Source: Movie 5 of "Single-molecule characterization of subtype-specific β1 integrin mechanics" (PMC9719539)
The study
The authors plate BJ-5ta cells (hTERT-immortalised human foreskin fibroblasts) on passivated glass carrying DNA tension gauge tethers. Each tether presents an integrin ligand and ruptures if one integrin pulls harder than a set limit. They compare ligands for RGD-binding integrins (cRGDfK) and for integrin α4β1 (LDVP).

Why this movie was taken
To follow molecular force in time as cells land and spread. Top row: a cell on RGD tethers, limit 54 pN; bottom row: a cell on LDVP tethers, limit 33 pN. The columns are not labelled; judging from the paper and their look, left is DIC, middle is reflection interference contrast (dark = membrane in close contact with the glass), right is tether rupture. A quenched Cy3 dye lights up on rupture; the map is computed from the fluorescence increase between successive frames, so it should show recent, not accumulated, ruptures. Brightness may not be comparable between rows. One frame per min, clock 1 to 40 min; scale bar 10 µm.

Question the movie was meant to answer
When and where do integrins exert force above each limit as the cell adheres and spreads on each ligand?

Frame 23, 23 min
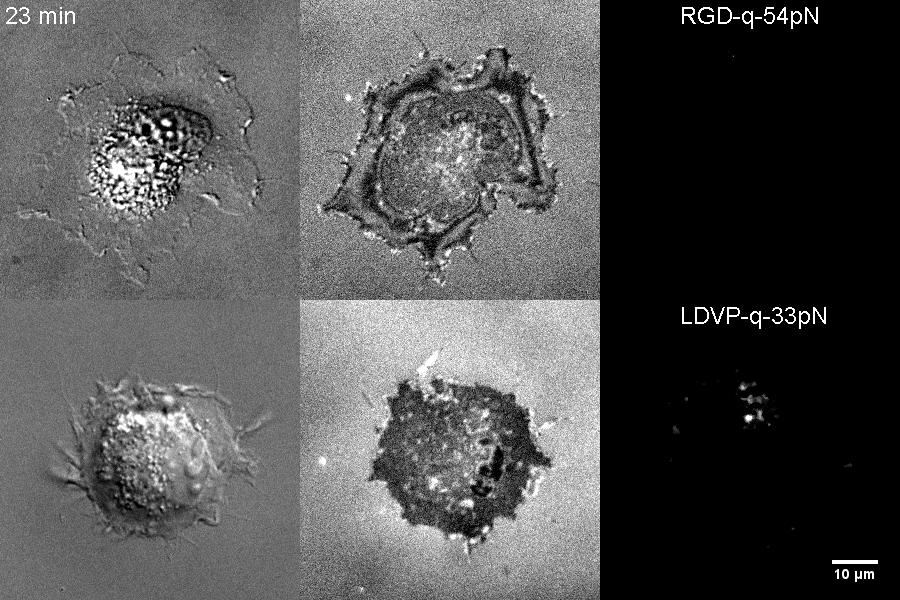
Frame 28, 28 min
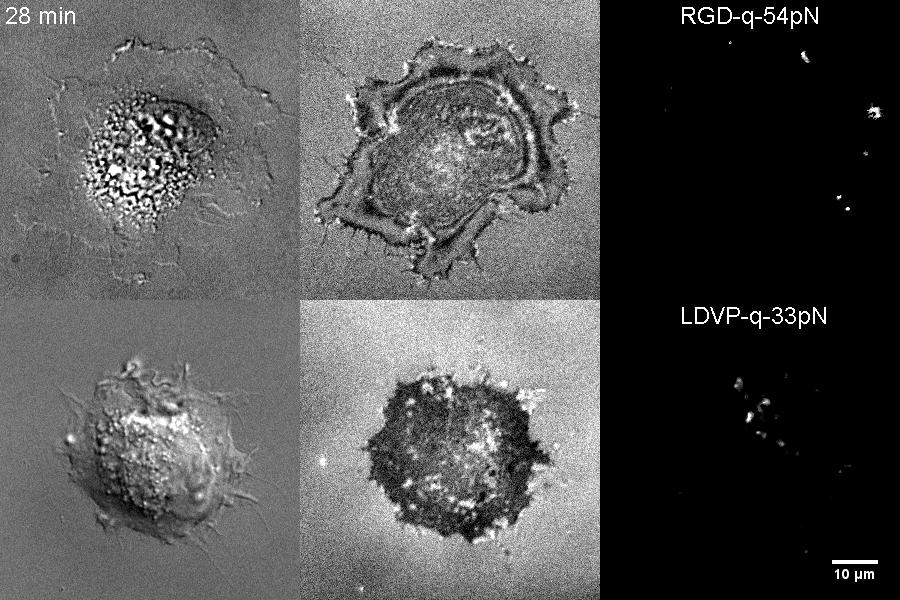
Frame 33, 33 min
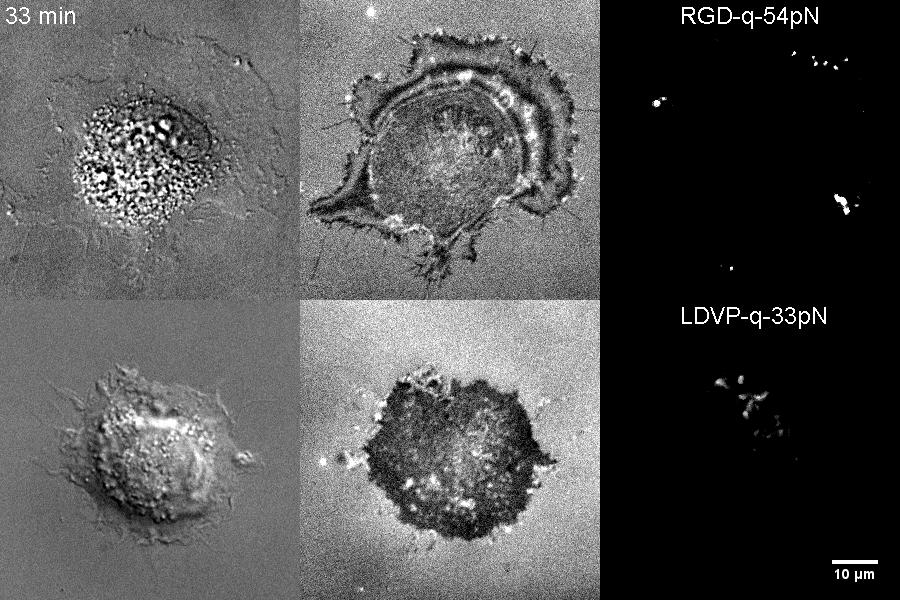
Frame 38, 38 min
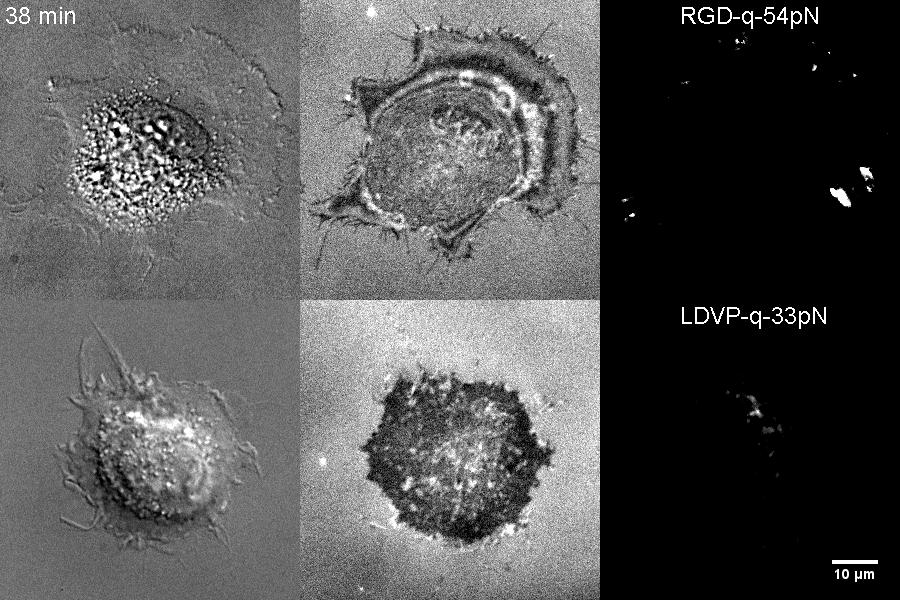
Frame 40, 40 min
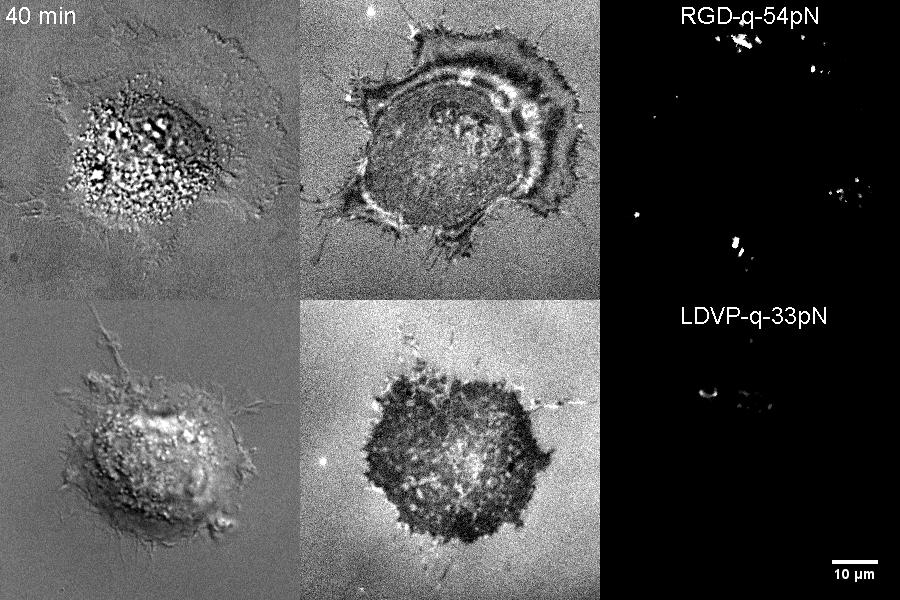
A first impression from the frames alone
One adhesive corner ruptures 54 pN tethers again and again within a small patch of glass. Frames: the lower-right lobe gives ruptures within roughly 1-2 µm of the same place from 28 to 35 min, goes quiet, then fires far more strongly at 38-39 min. Established: a ruptured tether cannot report again. Inference: the first episode did not use up the local tethers, which weakens depletion as the reason for the lull and favours unloading and reloading, or a slightly shifted adhesion reaching fresh tethers. The upper-right corner also fires at nearly one place from 26 to 29 min, more like a stationary adhesion than a front moving with the edge.

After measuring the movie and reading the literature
One cell corner breaks force tethers twice
In one cell, one corner broke strong molecular tethers for several minutes, weakened for about four minutes, then broke more on a slightly shifted, half-overlapping patch, which suggests, without proof, that the first pull left some tethers intact.

Two tests this claim needs could not be run: raw Cy3 with a fully unquenched reference, and an adhesion marker. Everything below rests on one patch in one cell, in a clipped display map.

A fibroblast spreading on RGD ligands whose tethers rupture above 54 pN pulls hard at a few corners of its edge. The reader saw the lower-right corner fire, fall quiet and fire again, and argued that the first bout had not used up the tethers.

The two bouts are there. Signal was high at 30-33 min, roughly 4- to 13-fold lower at 34-37, and highest in the movie at 38-39. The patch covers about 15 um2, larger than stated, and it shifts by 1.5 um between bouts, only partly toward the cell body; the later footprint shares 46% of its pixels with the earlier. That overlap is no more than a displaced copy of the patch would give, which counts against anything special. In favour of leftover tethers, 84% of the 64 pixels most lit before brightened again at 38 min, whereas none of 29 similarly lit pixels elsewhere did. This also speaks against a field-wide focus or gain flicker. A static speck moved at most 0.6 px, so drift alone cannot explain the shift.

The interference image under the second footprint darkened over the same minutes, as closer contact would make it. But in the shared core the darkening came at 39 min, after refiring began, so contact is not shown to drive it.

The simplest account is an adhesion region that weakens and re-engages slightly displaced, breaking some leftover and some fresh tethers. Incomplete depletion is supported; unloading and reloading is untested, and pure sliding onto fresh tethers remains a strong rival. Elsewhere on this cell refiring is mostly on new ground: this patch holds 159 of 250 refiring RGD pixels, and eight comparisons at six other sites gave 0-35% overlap. The other four movies show no rupture channel in the frames viewed.

Strength over time is unreliable. Figure 5a, apparently the same cell, is bright at 26-28 min and blank at 40, opposite to the movie; two-minute summing and higher contrast do not explain a reversed trend. 'Far more strongly' is therefore unproven.

The paper says most signals move centripetally as adhesions mature and maps the patch as a compact blob. Streaked 54 pN rupture under moving adhesions is known, as is a traction rise before adhesion sliding. What remains is the two-bout timing and partial refiring at one site: a modest new case of a known kind.

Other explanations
1. A shifted adhesion meeting only fresh tethers, with overlap from blur and clipped display: about 22%. For: 54% of later pixels are new, shift 1.5 um, overlap ordinary for that shift. Against: 84% of 64 most-lit pixels refired at 38 min.
2. Processing or optical artefact (flicker of unquenched Cy3, focus, drift, display gain): about 15%. Against: bright old pixels elsewhere did not relight (0 of 29; these 29 px may be one patch); a fixed RICM speck moved at most 0.6 px against a 7 px shift, no duplicate frames; fiducial drift correction and 3-frame median filter in Methods. For: movie and Fig. 5a disagree on brightness in time, and local RICM darkening means a local height-linked fluorescence change cannot be excluded without raw Cy3.
3. Full depletion then replacement of tethers: about 3%. Ruptured tethers cannot reset (established); no replenishment is described in the passages read.

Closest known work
Nearest opened: PMC9719539 (source): plots the same patch and states centripetal movement; the two-episode time course at one site is not described in the passages read.
PMC5109487 (opened): 54 pN rupture streaks form as focal adhesions move, and streak rupture keeps increasing over 25 min in CHO-K1 cells; same sensor class and threshold, accumulated signal, no lull or refiring in passages read.
PMC11217342 (opened): a local traction rise precedes sliding and disassembly of a focal adhesion after optogenetic KANK1 activation; induced, bulk traction, different system.
Not opened: PMC11345772 (loading rate), PMC8097079 (super-resolved sensors). Repeated 'tugging' of focal adhesions is a lead from memory; checks did not return it.
Left as new: only the timing and partial same-pixel refiring at one site on irreversible tethers.

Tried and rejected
Field-wide focus or gain flicker: not supported, 0 of 29 bright old pixels elsewhere relit at 38 min. Stage drift as sole cause: rejected. Duplicate frames: none. Exceptional overlap: rejected, inside the displaced-copy range. Fixed 1-2 um spot: rejected. Contact tightening before refiring in the shared core: not supported. My first claim of 84-89% refiring: narrowed to 84% at 38 min, as the 39-min figure is not independent. Shift 'toward the cell body': narrowed to partly. Other movies as controls: no rupture channel seen. Fraction of tethers spent: not recoverable.

